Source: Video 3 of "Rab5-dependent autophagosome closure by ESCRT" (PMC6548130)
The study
The authors use budding yeast to test whether ESCRT, a set of protein complexes known for cutting vesicles off into late endosomes, has a role in autophagy, and whether the Rab5-type GTPase Vps21 affects it. Autophagy is induced by nitrogen starvation.

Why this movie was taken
It follows two tagged proteins over time in living wild-type cells; a companion movie films cells lacking Vps21. GFP-Atg8 (green) marks autophagosomes and the structures they form from; Snf7-mCherry (red) reports Snf7, an ESCRT-III subunit. Overlap would look yellow or orange. Cells were starved for 15 min, then spotted on starvation medium with agar and imaged on a spinning-disk confocal with three z-planes 0.6 µm apart (how they were combined is not stated). One two-colour panel; about 6 s between frames, about 25 min in total. The printed clock starts at zero. No scale bar; cell outlines are not marked.

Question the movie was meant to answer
Where are the Snf7 and Atg8 signals relative to each other during starvation, and does this change over time?

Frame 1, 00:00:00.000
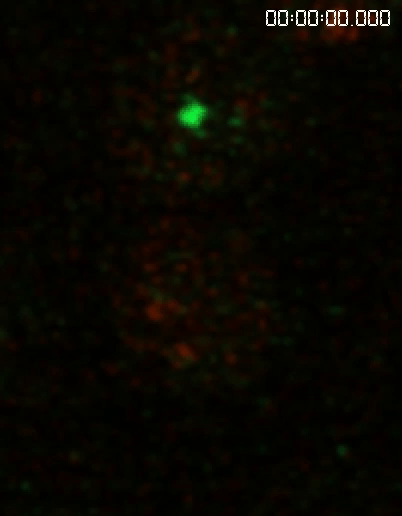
These yeast cells have been starved of nitrogen for at least 15 minutes, long enough for autophagy to have been switched on. From other work, starvation relieves TORC1 inhibition of the Atg1 complex, which gathers beside the vacuole and builds a cup-shaped membrane, the phagophore. Atg8, anchored to phosphatidylethanolamine, coats that membrane as it expands; the rim must then close by fission to make a double-membraned autophagosome, which fuses with the vacuole. Snf7 is the main polymer of ESCRT-III, which constricts and cuts membrane necks from the inside, classically at late endosomes. An open phagophore has a similar narrowing neck, so the experiment asks whether Snf7 comes to Atg8 structures, and when.

One cell already holds a single compact, intense GFP-Atg8 punctum, so an Atg8-bearing assembly exists at clock zero. It could be a pre-autophagosomal site, a growing phagophore or a closed autophagosome; at this resolution one frame cannot separate these. Snf7-mCherry is weak and scattered, with slightly stronger patches well away from the punctum, probably endosomal or cytosolic pools, though some are barely above noise. The punctum shows no detectable Snf7 overlap, so ESCRT-III has not visibly accumulated there yet.

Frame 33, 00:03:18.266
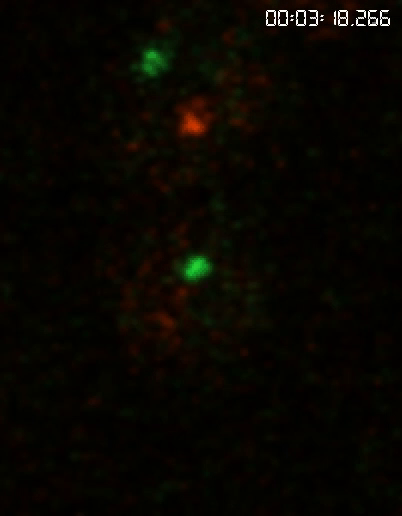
Snf7 now appears in compact bodies, probably late endosomes where ESCRT-III concentrates, and one of them holds an Atg8 structure for about 25 s. In the lower of two hazy regions, evidently separate cells, a Snf7 body flashes into view at 0:06 and 0:31. From 0:43 a small Atg8 structure lies against it, sits between two Snf7 spots at 1:01, and is covered by Snf7 at 1:07. Contact over five consecutive frames makes chance overlap in depth less likely, although an endosome docked on the Atg8 membrane would look the same as ESCRT-III assembling there. Both are lost at 1:13. A bright Atg8 punctum there at 3:18 has no clear Snf7 partner and may be newly assembled or newly in view.

In the upper region the Atg8 punctum stays unpaired. A Snf7 spot comes near it at 1:01 without overlap, Atg8 fades almost completely by 1:25, and a punctum is seen again nearby from about 1:52. A strong Snf7 body appears at 2:50, but the gap between them is still about a quarter of the cell's width at 3:18.

Because both proteins dim together in both cells at 1:13, bodies are probably leaving the thin imaged slab, so fading is not evidence of vacuolar delivery. The weak Snf7 at clock zero may likewise reflect focus rather than a dispersed pool.

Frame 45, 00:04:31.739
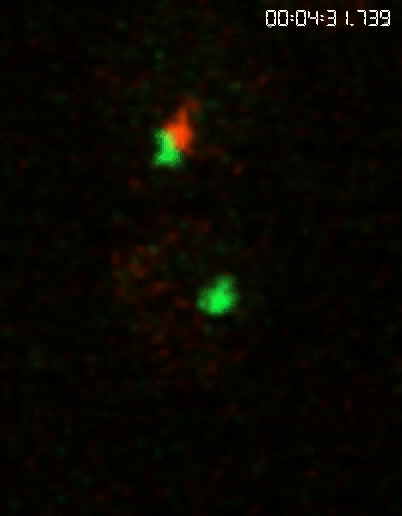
Snf7 and Atg8 now come into sustained contact in the upper region, the strongest association so far. At 3:30 a small Snf7 spot touches the edge of an Atg8 punctum there, but both dim by 3:43. From 4:06 another Atg8 structure lies against an elongated Snf7 body. Their signals partly overlap at 4:19, and they still abut, both brighter, at 4:31. Staying paired for about 25 s makes a chance crossing less likely. Snf7 could be assembling at one part of the Atg8 membrane, such as a closing rim, but a late endosome resting against it would look similar. Closure itself is not visible.

The lower Atg8 punctum disappears by 3:30 and is bright again by 4:19 without a Snf7 partner, so association is not constant. At 3:55 Snf7 is bright in both regions while Atg8 is nearly absent, so my earlier account of joint dimming was too simple: the bodies probably also move through depth independently.

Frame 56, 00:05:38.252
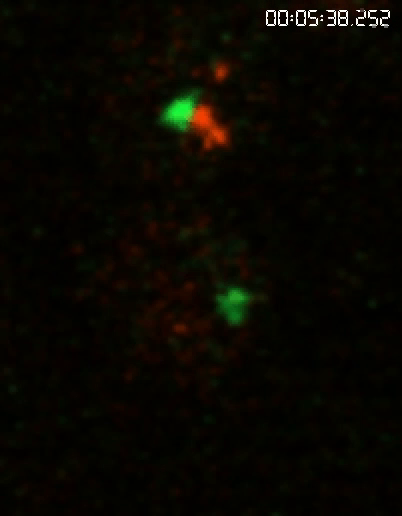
In the upper region, Snf7 stays beside the Atg8 structure and the contact keeps recurring, now for about 90 s since 4:06. Their signals partly overlap at 4:43. Snf7 is almost lost at 4:55 while a dimmer Atg8 structure remains. At 5:01 Atg8 is broad and slightly hollow, as a cup or autophagosome seen face-on might look, though a defocused body could also look so, and Snf7 is already back at its edge. Snf7 forms a chain of spots along one side at 5:07, nearly continuous at 5:14. Overlap recurs at 5:26, and by 5:38 the two abut again, with a separate Snf7 spot nearby.

Such repeated pairing suggests tethering or confinement to a shared site, probably beside the vacuole. However, the Snf7 assembly is elongated, multipart and extends beyond the Atg8 body, so much of it is probably clustered endosomes; a smaller pool at the Atg8 rim remains possible. The loss at 4:55 and return within 6 s could be ESCRT-III turnover, since single assemblies on yeast endosomes last only 3–45 s (PMC5665648), but movement through focus fits equally well.

The lower Atg8 structure dims around 5:07–5:14, then partly recovers, still without a clear Snf7 partner.

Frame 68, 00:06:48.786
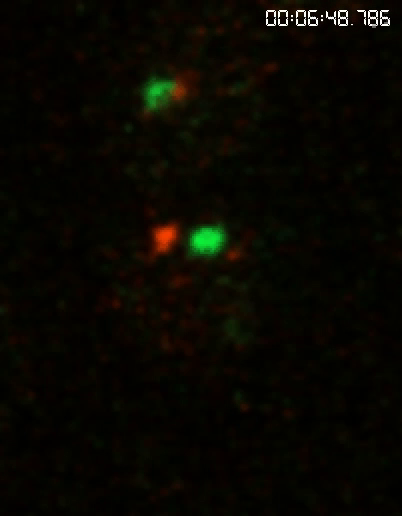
In the upper region, Snf7 and Atg8 stay associated in every frame, extending the pairing to about 160 s and strengthening the case for tethering or a shared site. Their geometry keeps changing: overlap is broad at 6:00, the two mostly lie side by side at 6:12, and mixed signal is confined to one end of the Atg8 structure at 6:25. At 6:37 Snf7 forms a compact body against Atg8; by 6:48 both are dimmer and Snf7 is a small patch at the edge. That patch could be ESCRT-III at a closing rim, but a tumbling Atg8–endosome pair partly leaving focus would look the same, so neither closure nor Snf7 disassembly is established.

In the lower region, bright Atg8 and Snf7 bodies appear close together but separated at 6:48, having probably moved into focus. Faint Atg8 persists near its earlier site, so my "lower Atg8 structure" may have been two.

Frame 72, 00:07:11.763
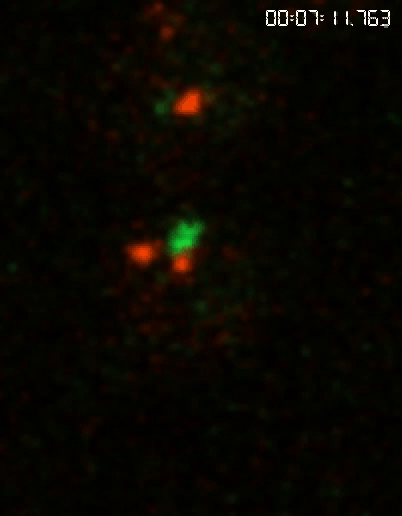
In the lower region, an Atg8 structure again gains a contacting Snf7 partner, the first there since 0:43–1:07. Both signals nearly vanish at 7:05, probably through movement in depth, then return at 7:11 with a compact Snf7 body against one end of an elongated Atg8 structure and a second Snf7 body separate from it. The end-on contact suits ESCRT-III at a phagophore rim, but a docked endosome would look the same, and one frame cannot show that it lasts.

In the upper region, Snf7 overlaps one end of the Atg8 structure at 6:54, appears as spots around it at 7:00, and forms a strong body overlapping its edge at 7:05. By 7:11 Snf7 remains bright while Atg8 is barely detectable. Closure followed by vacuolar fusion, or Atg4 releasing Atg8 from the membrane, could cause this loss, but so could the Atg8 body leaving focus; whether it returns will help decide.

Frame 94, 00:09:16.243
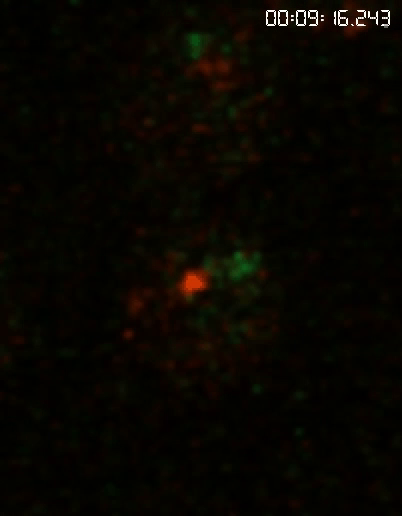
In the lower region, Snf7 and Atg8 move from end-on contact to real overlap and then separate. Overlap is strongest at 7:17–7:23, when Snf7 signal lies within about half of a bright, compact Atg8 body while the rest of the Snf7 body projects from it. It shrinks to one edge by 7:28–7:34, and the two stand just apart at 7:40, before a dimmer mixed spot at 7:51. This is the best candidate so far for ESCRT-III on an Atg8 membrane, although an endosome lying above or below it would also give mixed signal. By 8:14 Atg8 is nearly gone beside an elongated Snf7 body; Atg8 patches return at 8:25, and at 8:36 Snf7 is nearly absent. Snf7 is compact again by 8:48, and at 9:16 it sits next to a weaker Atg8 patch without overlapping it. The order would suit closure followed by Atg8 release or fusion, but Atg8's reappearance and Snf7's own disappearance fit movement through focus as well.

In the upper region, Atg8 is back beside Snf7 from 7:17, which weakens fusion as the reason for its dimming at 7:11. It fades again by 8:14, then abuts Snf7 at 8:42–8:53, so the partners probably share a site rather than staying merged.

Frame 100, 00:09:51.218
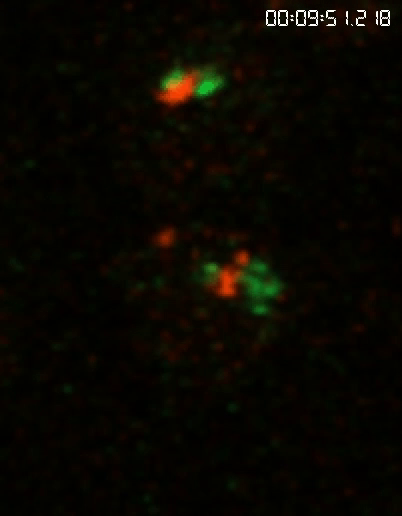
In the upper region, Snf7 and Atg8 come back together and overlap in most frames from 9:27 to 9:51, suggesting that the partners share a site even when their signals fade. At 9:27 a bright Atg8 body carries a small Snf7 spot at its edge, with a larger Snf7 body beside it. By 9:33 there are two Atg8 bodies with Snf7 between them and overlapping one; mixed signal is broad at 9:39, and by 9:51 Snf7 again lies between two Atg8 bodies. One Snf7-rich endosome cluster contacting two Atg8 structures would explain this, as would ESCRT-III on part of a single, unevenly labelled phagophore. If the channels were taken in turn, movement could distort the overlap.

In the lower region, one compact Atg8 body at 9:21 gives way to several patches, arcing around Snf7 by 9:39–9:45. Six seconds is probably too fast for new autophagosomes to form, so existing structures probably moved or rotated into view. Snf7 abuts them by 9:51, with little overlap.

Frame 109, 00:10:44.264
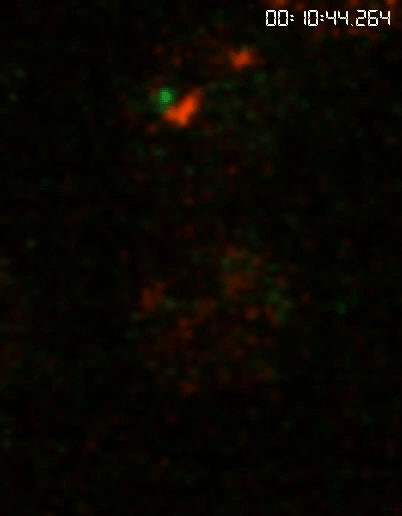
In the upper region, one Atg8 structure stays with Snf7 while the other moves off, which favours my earlier reading of two structures over one unevenly labelled phagophore. Both border Snf7 at 9:57 and again at 10:15, and by 10:20–10:26 the second is a faint Atg8 patch lying apart from the pair. The remaining Atg8 overlaps Snf7's edge at 10:09, overlaps one end at 10:26, then becomes a small, round punctum that barely touches Snf7 by 10:44. A phagophore closing and leaving its ESCRT-III partner could look like this, but so could an elongated structure turning end-on. Snf7 is strong and elongated except for one sharp dip at 10:38, and regains its form within 6 s. Single ESCRT-III assemblies on yeast endosomes last 3–45 s (PMC5665648), so a body this persistent is probably an endosome cluster rather than one rim assembly. A second Snf7 body appears at 10:32 without a clear Atg8 partner.

In the lower region, Atg8 gathers into one body beside Snf7, with slight overlap at 10:32. Both are nearly lost by 10:44, more likely through movement out of focus than simultaneous disassembly.

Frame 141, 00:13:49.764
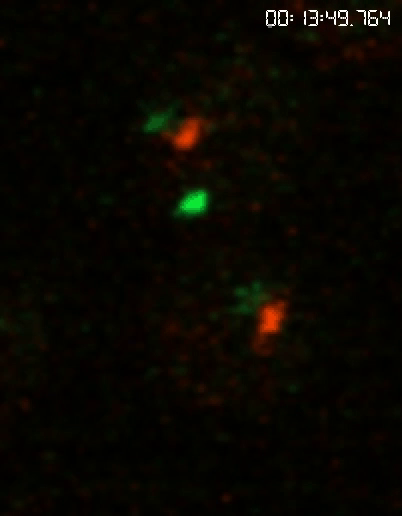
In the lower region, Snf7 and Atg8 return as partners and stay together for nearly two minutes, the longest pairing there so far, which supports movement through focus rather than disassembly as the reason for their loss at 10:44. Snf7 is back by 10:55 beside a faint Atg8 trace, and a bright Atg8 body abuts it from 11:35. They touch or partly overlap in most frames until about 13:20: Snf7 covers part of Atg8 at 11:41 and 12:21, a clear gap opens at 12:10, and mixed signal is present at 13:08–13:19. This outlasts the 3–45 s of a single ESCRT-III assembly on yeast endosomes (PMC5665648), so a docked endosome, or repeated ESCRT-III recruitment to one Atg8 membrane, fits better than one fission event. By 13:49 a dim Atg8 patch borders strong Snf7.

In the upper region, the partnership proves reversible: an Atg8 punctum stays clearly apart from the Snf7 cluster at 11:12–11:35, and a structure abuts it at 12:45. At 13:19 a bright Atg8 punctum appears clear of Snf7; a small Snf7 spot comes close at 13:43 without touching, and the punctum is alone again at 13:49 while another, dimmer Atg8 structure borders Snf7. The lone body could be a closed autophagosome freed from ESCRT-III, or a phagophore that has not recruited it; its link to the 12:45 pair is uncertain.

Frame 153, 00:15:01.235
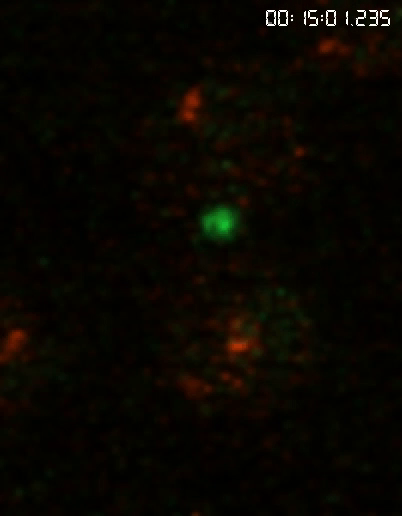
In the upper region, the Atg8 structure without Snf7 stays unpaired, so Atg8 membranes evidently spend long periods away from the main ESCRT-III pool. It is intense at 14:01, nearly lost by 14:24, then recovers to a rounder, broader body with a dimmer patch inside at 15:01. That shape suggests a cup or hollow autophagosome, but a defocused body can look similar. If it is the same structure, its earlier brightness favours movement through depth over new growth. Missing Snf7 fits either a phagophore not yet at closure or an autophagosome that has already closed. The dimmer Atg8 structure beside Snf7 is a faint mixed spot at 14:01, then lost, while the Snf7 cluster persists as endosomes would.

In the lower region, Snf7 becomes diffuse and overlaps Atg8 at 14:01–14:13; both are weak by 14:24. Snf7 is compact again at 14:48, without a distinct Atg8 partner. Closure and Atg8 loss could follow this order, but Atg8 has previously returned after such fading.

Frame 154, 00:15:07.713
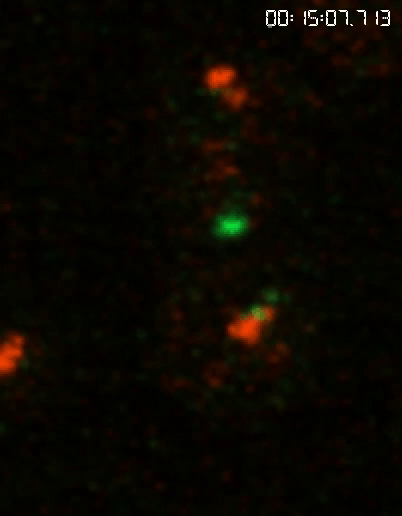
In the lower region, Atg8 is again in contact with Snf7: a small, dim Atg8 patch overlaps one end of a now strong Snf7 body, and a fainter Atg8 patch lies just beyond it. This return weakens closure and Atg8 release as the reason for the earlier fading. The mixed spot could be ESCRT-III on a small phagophore, or an Atg8 structure resting on an endosome cluster.

Snf7 brightens within about 6 s in the lower body, the upper cluster and a third body at the field's edge, in another cell. A change of focus could do this, but the edge body had already flashed on and off by itself between 14:30 and 15:01, so separate bodies moving into view at the same moment is as likely. Either is more plausible than ESCRT-III assembling everywhere at once.

In the upper region, Atg8 remains well apart from the Snf7 cluster, which now resolves into two touching bodies. The Atg8 body is more compact and flattened, without its dimmer interior, so the hollow look at 15:01 was probably defocus or a cup seen from another angle, not evidence of a completed autophagosome.

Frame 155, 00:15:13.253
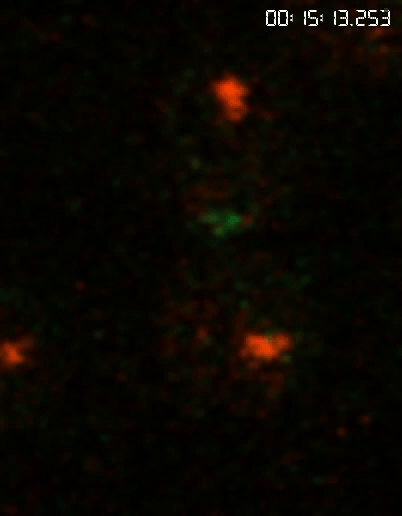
Atg8 fades at both sites within about 6 s while Snf7 stays strong, so the two proteins are again changing independently. The isolated upper Atg8 body drops to faint, broken patches at the same place, with no convincing Snf7 partner. Because Atg8 dims here without ESCRT-III contact as well as beside Snf7, fading alone cannot be read as ESCRT-driven closure. Near-simultaneous fusion or Atg4 release in what are probably separate cells seems unlikely; Atg8 structures slipping out of focus is the simpler reading.

In the lower region, the Snf7 body shifts and turns, and only a trace of Atg8 remains, in the notch between its main part and a smaller lobe. The mixed spot lay in much the same place at 15:07, so the Atg8 structure may be docked and turning with the endosome cluster, although this trace is near noise. The two upper Snf7 bodies now look merged, probably through rotation or clustering rather than new assembly.

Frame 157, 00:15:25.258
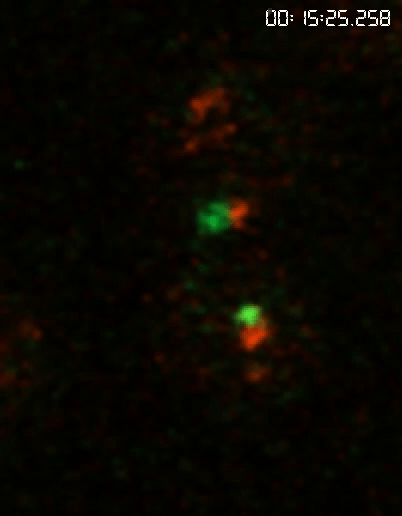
The Atg8 structure that had stayed apart from Snf7 now has a Snf7 partner, so isolation was a passing state, assuming it is the same structure. It returns compact and bright at the same place by 15:19, which supports movement through focus over fusion or Atg4 release. Snf7 is only a faint trace at its edge at 15:19, then a distinct body against that side at 15:25, while Atg8 looks broader, dimmer and uneven. A weak Snf7 spot already lay there at 15:13, so I may have dismissed an early partner. ESCRT-III assembling at a phagophore rim would fit, as would a small endosome docking or coming into focus. The main upper Snf7 cluster breaks into dim pieces meanwhile, but no transfer is visible.

In the lower region, Snf7 weakens beside faint Atg8 at 15:19; by 15:25 a bright Atg8 punctum abuts compact Snf7, with little overlap. Six seconds is probably too fast for new growth, so the pair probably moved into view.

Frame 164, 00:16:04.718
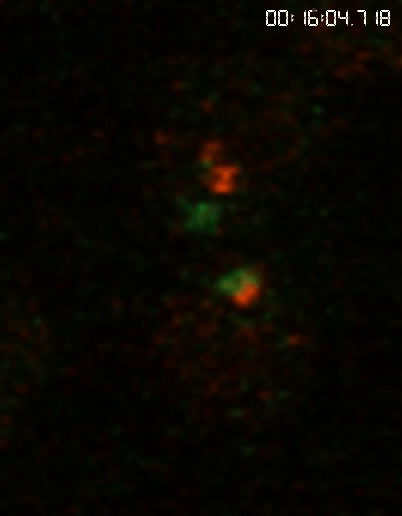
In the lower region, Snf7 and Atg8 go from side-by-side contact to overlap, and their pairing lasts about 40 s. Snf7 overlaps one side of the Atg8 structure at 15:30 and weakens at its edge by 15:36, then mixed signal fills much of the body at 15:47. At 15:53 Snf7 dominates with little Atg8, but by 15:58 a dim Atg8 halo surrounds a compact mixed spot, and at 16:04 Snf7 again caps one side of a broader Atg8 patch. ESCRT-III on a phagophore rim seen from changing angles would fit, as would an endosome docked there and tumbling with it. Atg8's return argues against completed fusion at 15:53.

In the upper region, Snf7 lies on the opposite side of Atg8 by 15:30, stands slightly apart at 15:36, and is back on the first side by 15:53. Such switching, with gaps, weakens my suggestion of rim assembly at 15:25; mobile endosomes, perhaps more than one, are likelier. Both nearly vanish at 15:58, then return separated, probably through focus.

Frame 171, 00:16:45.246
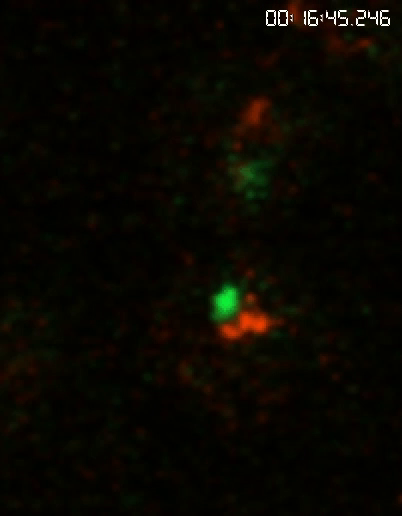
In the lower region, Snf7 and Atg8 remain partners, extending the pairing to about 80 s since 15:25. Snf7 overlaps much of the Atg8 body at 16:10. As Atg8 brightens at 16:22–16:33, mixed signal is confined to one edge, with little Snf7 beyond it. That small edge pool is a good candidate for ESCRT-III at a phagophore rim, although a partly defocused endosome would look similar. A larger Snf7 body returns at 16:39 and by 16:45 is a multipart chain bordering Atg8 with little overlap, more like clustered endosomes. Atg8 remains bright and compact, so there is no sign of vacuolar fusion, while closure itself remains unresolved.

In the upper region, the partners meet again briefly. Snf7 touches Atg8 by 16:16 and abuts it as a compact body at 16:22. At 16:33 one Snf7 body overlaps Atg8's end while another lies apart, supporting more than one mobile endosome. Only traces flank Atg8 at 16:39, and by 16:45 dim Atg8 stands clear of the main Snf7 body.

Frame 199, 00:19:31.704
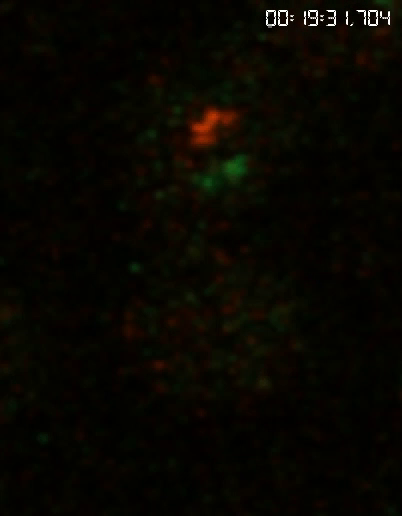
In the lower region, Snf7 and Atg8 stay paired until about 17:50, bringing the association to well over 100 s since 15:25, and then the Atg8 structure disappears. Two Snf7 bodies flank bright Atg8 at 16:51–16:57 and overlap about half of it at 17:02. Atg8 dims from 17:14 with Snf7 still touching, its last compact form is at 17:50, and at 18:37 a compact Snf7 body carries only a trace of Atg8. That order suits closure followed by fusion or Atg8 release, and this loss lasts longer than earlier ones: no Atg8 body is back by 19:31. Snf7 is also lost after 18:43, however, so both may have left focus.

In the upper region, the Atg8 structure is probably still an open phagophore, with Snf7 contacting it only briefly. It alternates between elongated (17:38–17:45), compact (18:08) and rod-like (18:37–19:00), the rod being two to three times longer than wide. A sphere would look round from any angle, so a flattened or cup-shaped membrane turning fits better than my earlier idea of a closed autophagosome, although two adjacent structures could also look elongated. Snf7 abuts it at 17:02, curves along one side at 17:14, and overlaps one end at 17:32–17:38. The rod then has no clear Snf7 overlap, and by 19:31 a dim, two-part Atg8 patch lies just apart from a strong Snf7 cluster. Short contacts could be ESCRT-III visiting the rim or passing endosomes.

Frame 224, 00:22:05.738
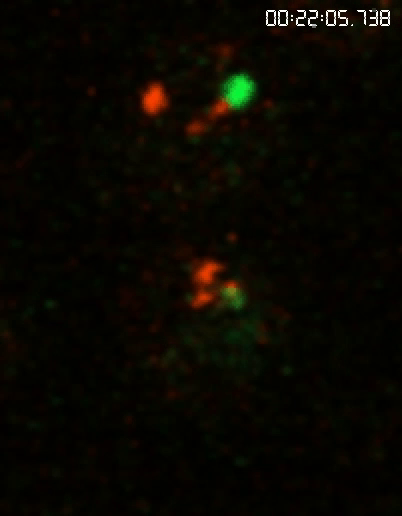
In the lower region, diffuse GFP-Atg8 signal builds up on one side of the cell from about 19:44, a bit more than doubling above background by 22:05, while the opposite side hardly changes. Local filling, rather than a rise in cytosolic Atg8, is what vacuolar delivery would produce, since yeast release GFP from delivered GFP-Atg8 (PMC9385206). It follows the Atg8 loss near 17:50, so fusion of that structure is a plausible source, but the vacuole is unmarked and blurred Atg8 bodies could contribute. Compact Atg8 returns apart from Snf7 at 20:43. At 20:55 a bright Atg8 punctum touches Snf7, at 21:02 most of it is mixed with Snf7, and overlap recurs at 21:27 before edge contact at 21:45 and 22:05, beside multipart, endosome-like Snf7.

In the upper region, the dim Atg8 patch from 19:31 touches Snf7 at 19:55–20:01 and is almost lost by 20:20. A second Atg8 punctum, visible at 20:55 together with the first, reaches the other end of the Snf7 cluster and mixes with it at 21:14. They part at 21:20, overlap again at 21:27, and keep only an edge contact from 21:45 until 22:05, when the Atg8 body is rounder, larger and very bright. A phagophore gaining Atg8 and closing as ESCRT-III leaves would fit, but so would an Atg8 body rising into focus while turning away from a docked endosome.

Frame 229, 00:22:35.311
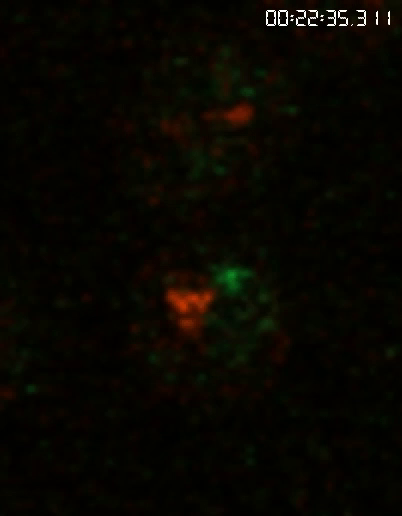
In the upper region, Atg8 and Snf7 separate before Atg8 is lost, the order expected if a phagophore closes, sheds ESCRT-III and then fuses with the vacuole. A small Snf7 spot still touches the bright Atg8 body at 22:11. By 22:17 Snf7 is a faint trace standing clear while Atg8 stays bright; Atg8 then dims at 22:23 and is gone by 22:29, leaving a strong Snf7 body that weakens by 22:35. Fusion or Atg4 release could explain this, but about 12 s is short for either, and Atg8 has repeatedly returned after leaving focus.

In the lower region, Snf7 goes from bordering Atg8 at 22:11 to overlapping it at 22:17–22:29, ending as a compact spot at its edge. By 22:35 a brighter Atg8 patch sits beside a separate Snf7 cluster, so this pairing is also reversible. The Atg8 haze alongside now stands at about two and a half times its 19:31 level above background. It stays confined to one side of the cell, where diffuse Snf7 is weaker than on the other side. Vacuolar lumen holding GFP fits that pattern better than cytosolic Atg8, which should fill the rest of the cell as well.

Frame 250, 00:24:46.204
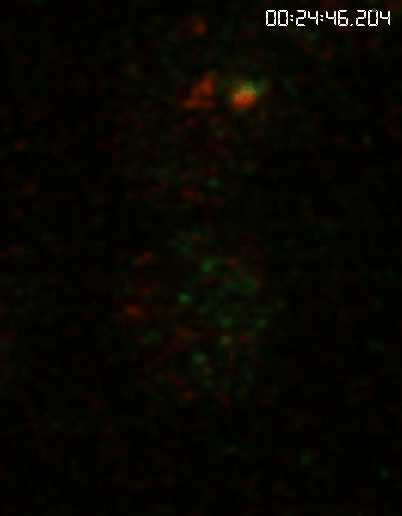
In the upper region, Atg8 and Snf7 end the interval overlapping again, so separation followed by Atg8 loss is not a reliable sign of closure and fusion here. A dim Atg8 patch touches Snf7 at 22:59, and little Atg8 remains from 23:34 until about 24:10 while Snf7 shifts between compact and multipart forms. An Atg8 patch abuts Snf7 at 24:15 and stands apart from it at 24:39, and by 24:46 mixed signal fills much of one compact body, with Atg8 extending past one side. A second Snf7 body lies apart without Atg8. ESCRT-III on a new or returning phagophore would fit, as would an Atg8 structure docked on one endosome; its identity with the body lost at 22:29 is unknown.

In the lower region, Atg8 stays beside Snf7 through 23:17, with a clear gap at 23:05, then outlasts it: Snf7 is gone by 23:23 while dim Atg8 persists to about 23:45. Small, separate spots of each at 24:21 are nearly gone by 24:46. Snf7 leaving first could follow closure, but drift out of focus remains simpler. The Atg8 haze holds its raised level until about 24:10 and remains after the compact Atg8 has faded, so it is not just glare from a bright punctum. This favours GFP already delivered to the vacuole, without showing which Atg8 structure brought it.

